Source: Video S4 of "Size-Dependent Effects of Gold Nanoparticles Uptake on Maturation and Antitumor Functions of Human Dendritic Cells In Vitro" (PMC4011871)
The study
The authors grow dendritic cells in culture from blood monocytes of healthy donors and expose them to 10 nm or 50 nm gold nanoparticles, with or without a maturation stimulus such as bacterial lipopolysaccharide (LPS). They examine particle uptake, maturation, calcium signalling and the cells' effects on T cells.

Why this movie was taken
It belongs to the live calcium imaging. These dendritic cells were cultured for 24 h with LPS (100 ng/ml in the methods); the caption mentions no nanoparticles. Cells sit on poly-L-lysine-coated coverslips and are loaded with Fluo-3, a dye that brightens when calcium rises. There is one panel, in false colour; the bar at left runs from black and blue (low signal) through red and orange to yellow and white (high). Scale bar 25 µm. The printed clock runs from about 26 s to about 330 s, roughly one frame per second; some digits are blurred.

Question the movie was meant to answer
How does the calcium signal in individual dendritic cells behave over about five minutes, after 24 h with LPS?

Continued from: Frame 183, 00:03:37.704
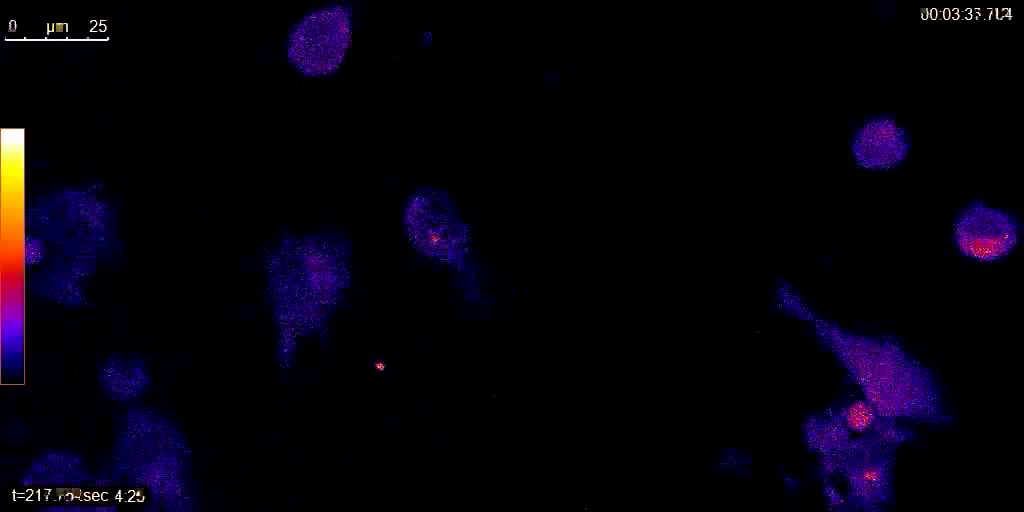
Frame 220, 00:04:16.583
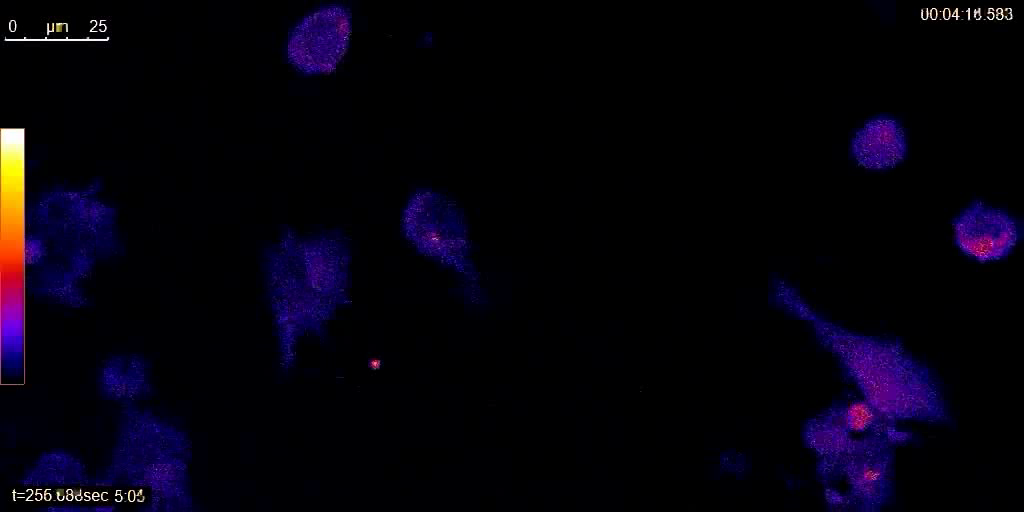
The dendritic cells remain near resting calcium for another 39 seconds, and the large oval cell still does not repeat its transient. It ends with slightly stronger grains at its edge, but its interior does not follow, so this is within flicker. It has now been quiet for over 130 s since its signal began to fall, which further favours an isolated store release over oscillation, though a very slow rhythm remains possible. With every scan counted, nearly four minutes of recording hold one broad transient in one cell.

The central oval cell's spot weakens around 237 s and brightens in the same place around 245 s without its cytoplasm following, again like a vesicle near the focal plane. The half-bright cell's strong region is patchier at the end but keeps its place, which fits crowded dye-rich organelles.

The free particle moves over 4 µm and then comes most of the way back, so loose tethering is possible again.

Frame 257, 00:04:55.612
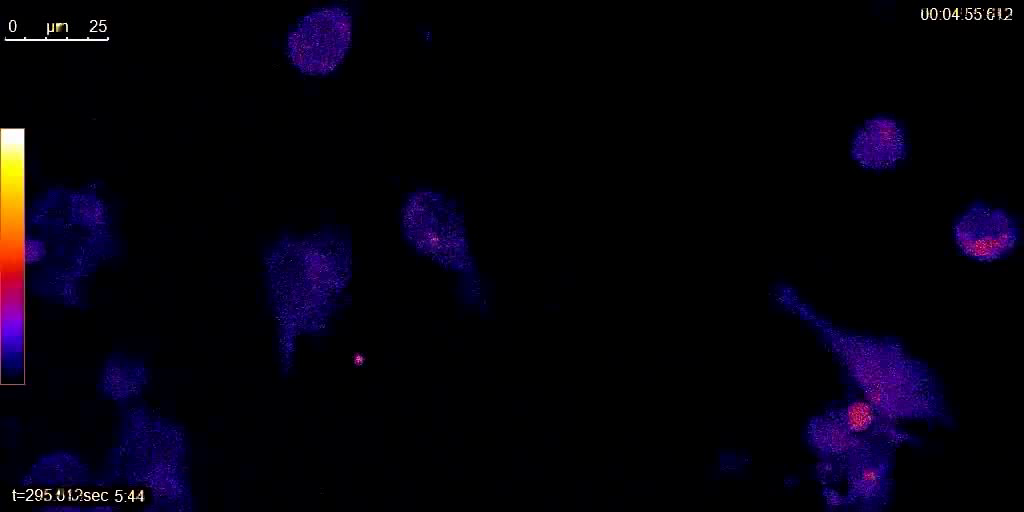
The dendritic cells hold resting calcium for another 39 seconds, with no whole-cell rise and no shared spike in any scan. The large oval cell has now gone about 170 s since its signal began to fall without a second transient, and its interior stays even, so the grains I noted at its edge were flicker. Roughly four and a half minutes of recording hold one broad transient in one cell. That fits occasional, self-contained store release in otherwise quiet cells, although one event cannot show what triggered it, and without an unstimulated comparison in this recording it cannot be credited to LPS.

The stores are not tested here, so quiet cells could have full stores and little IP3, or partly emptied ones.

The half-bright cell and the larger compact spot keep their places but go on fading. The dark-rimmed body instead brightens a little more, so passive dye retention alone does not explain it: calcium may be creeping up inside a poorly regulated fragment or small cell, or it may be moving into focus. The free particle shifts about 4 µm, mostly toward the spread cell with the narrow process, but does not touch it; I would not call this capture.

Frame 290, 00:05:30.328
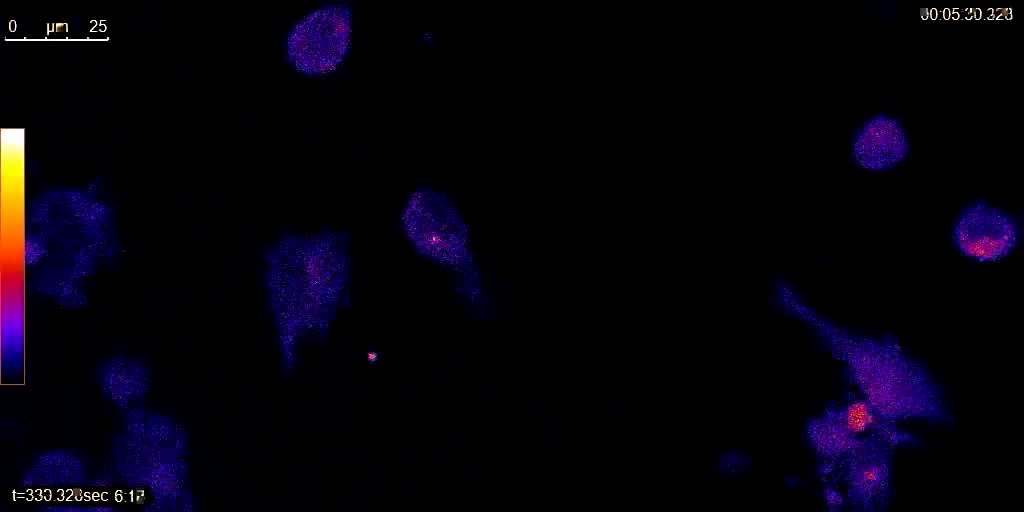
The dendritic cells finish the recording at resting calcium: over these last 35 seconds, no cell body rises as a whole and no rise is shared between neighbours. The large oval cell is about 205 s past the start of its fall without a repeat. About five minutes therefore hold one clear transient in one cell, with no brief spikes between.

Quiet does not mean an unchanged signal. The half-bright, large oval and process-bearing cells end roughly 35–50% below their levels of about 40 s, while the faint spread cells are within about 15% and the dark-rimmed body is a fifth brighter. Bleaching alone should not be so selective, so dye loss or falling calcium probably adds to it.

In other work, immature human monocyte-derived dendritic cells showed spontaneous, IP3-receptor-driven oscillations that were lost after LPS maturation. This quiet field fits that pattern, but by itself it cannot show that LPS caused it.

The central oval cell's spot ends sharper while its cytoplasm stays level, again like a vesicle near the focal plane. The half-bright cell keeps its crescent, a lasting dye difference rather than signalling. The free particle moves about 5 µm away from the spread cell, then partly back, which weakens any idea of capture.

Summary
Dendritic cells keep cytosolic calcium low by balancing leak against SERCA and plasma-membrane pumps. Opening of store or membrane channels upsets that balance, and Fluo-3 brightens. After 24 h with LPS, nearly all these cells showed no calcium spike from about 26 s to 330 s. There was no shared rise, and no wave ran along the long process.

The exception was the large smooth oval cell. It rose to about 2.4 times its earlier signal between 107 and 112 s, stayed high to about 124 s, and was back near its starting level by 140 s, later settling about a quarter below it. This fits store release followed by pumping, perhaps with Orai entry, though the sources were not separated. It did not repeat in the remaining 205 s, and no neighbour followed. The cell below the process-bearing one showed only a slow swell of about 15% at roughly 90–128 s, of uncertain cause.

Baselines drifted. In the first ten seconds thin processes gained and rounded cells dimmed, probably as focus settled. The half-bright, oval and process-bearing cells then lost 35–50%, while faint spread cells stayed within about 15%, so bleaching alone is unlikely. The half-bright cell and the larger compact spot kept their places, probably retained dye rather than signalling.

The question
The movie largely answers it for these cells. At one scan per second, individual LPS-treated cells were free of spikes and oscillation, apart from one cell's single transient lasting about 18 s at half height. Brief rises of about 30% in the main cell bodies would have been seen.

The study's own recording of immature cells, scanned at the same rate, looks different: seven of nine cells or touching pairs rose by at least a fifth, and two did so five or six times. That supports a loss of spontaneous activity, and fits reports that LPS maturation abolishes such oscillations.

Limits remain. These are single fields, and the immature cells were imaged straight after staining, so no 24 h culture without LPS is compared. Fluo-3 is not ratiometric, so neither differences between cells nor the slow dimming gives calcium concentrations.

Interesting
1. One cell fired alone. It may be incompletely matured, or may have had a chance IP3-driven release. I am confident of the rise but unsure of its cause. Longer recording with CD83 staining afterwards, plus calcium-free medium or an IP3-receptor blocker, would separate these.

2. One round cell kept a bright crescent beside a dimmer rounded area for five minutes, while both parts dimmed by about 40–45%. Dye-rich organelles crowded against a nucleus or vacuole would explain this; sustained local calcium entry is less likely. I am moderately confident. Nuclear, ER and lysosomal stains, a calcium-insensitive dye and ionomycin calibration would test it.

3. A dark-rimmed body beside the process-bearing cell brightened by about a fifth while that cell lost half its signal. It could be a fragment, a small cell or engulfed material, with calcium creeping up or focus improving. I am fairly sure its dye pool is separate but not of its identity. Z-stacks with membrane and LAMP1 labels, or photobleaching one side, would show whether it lies inside and shares dye.

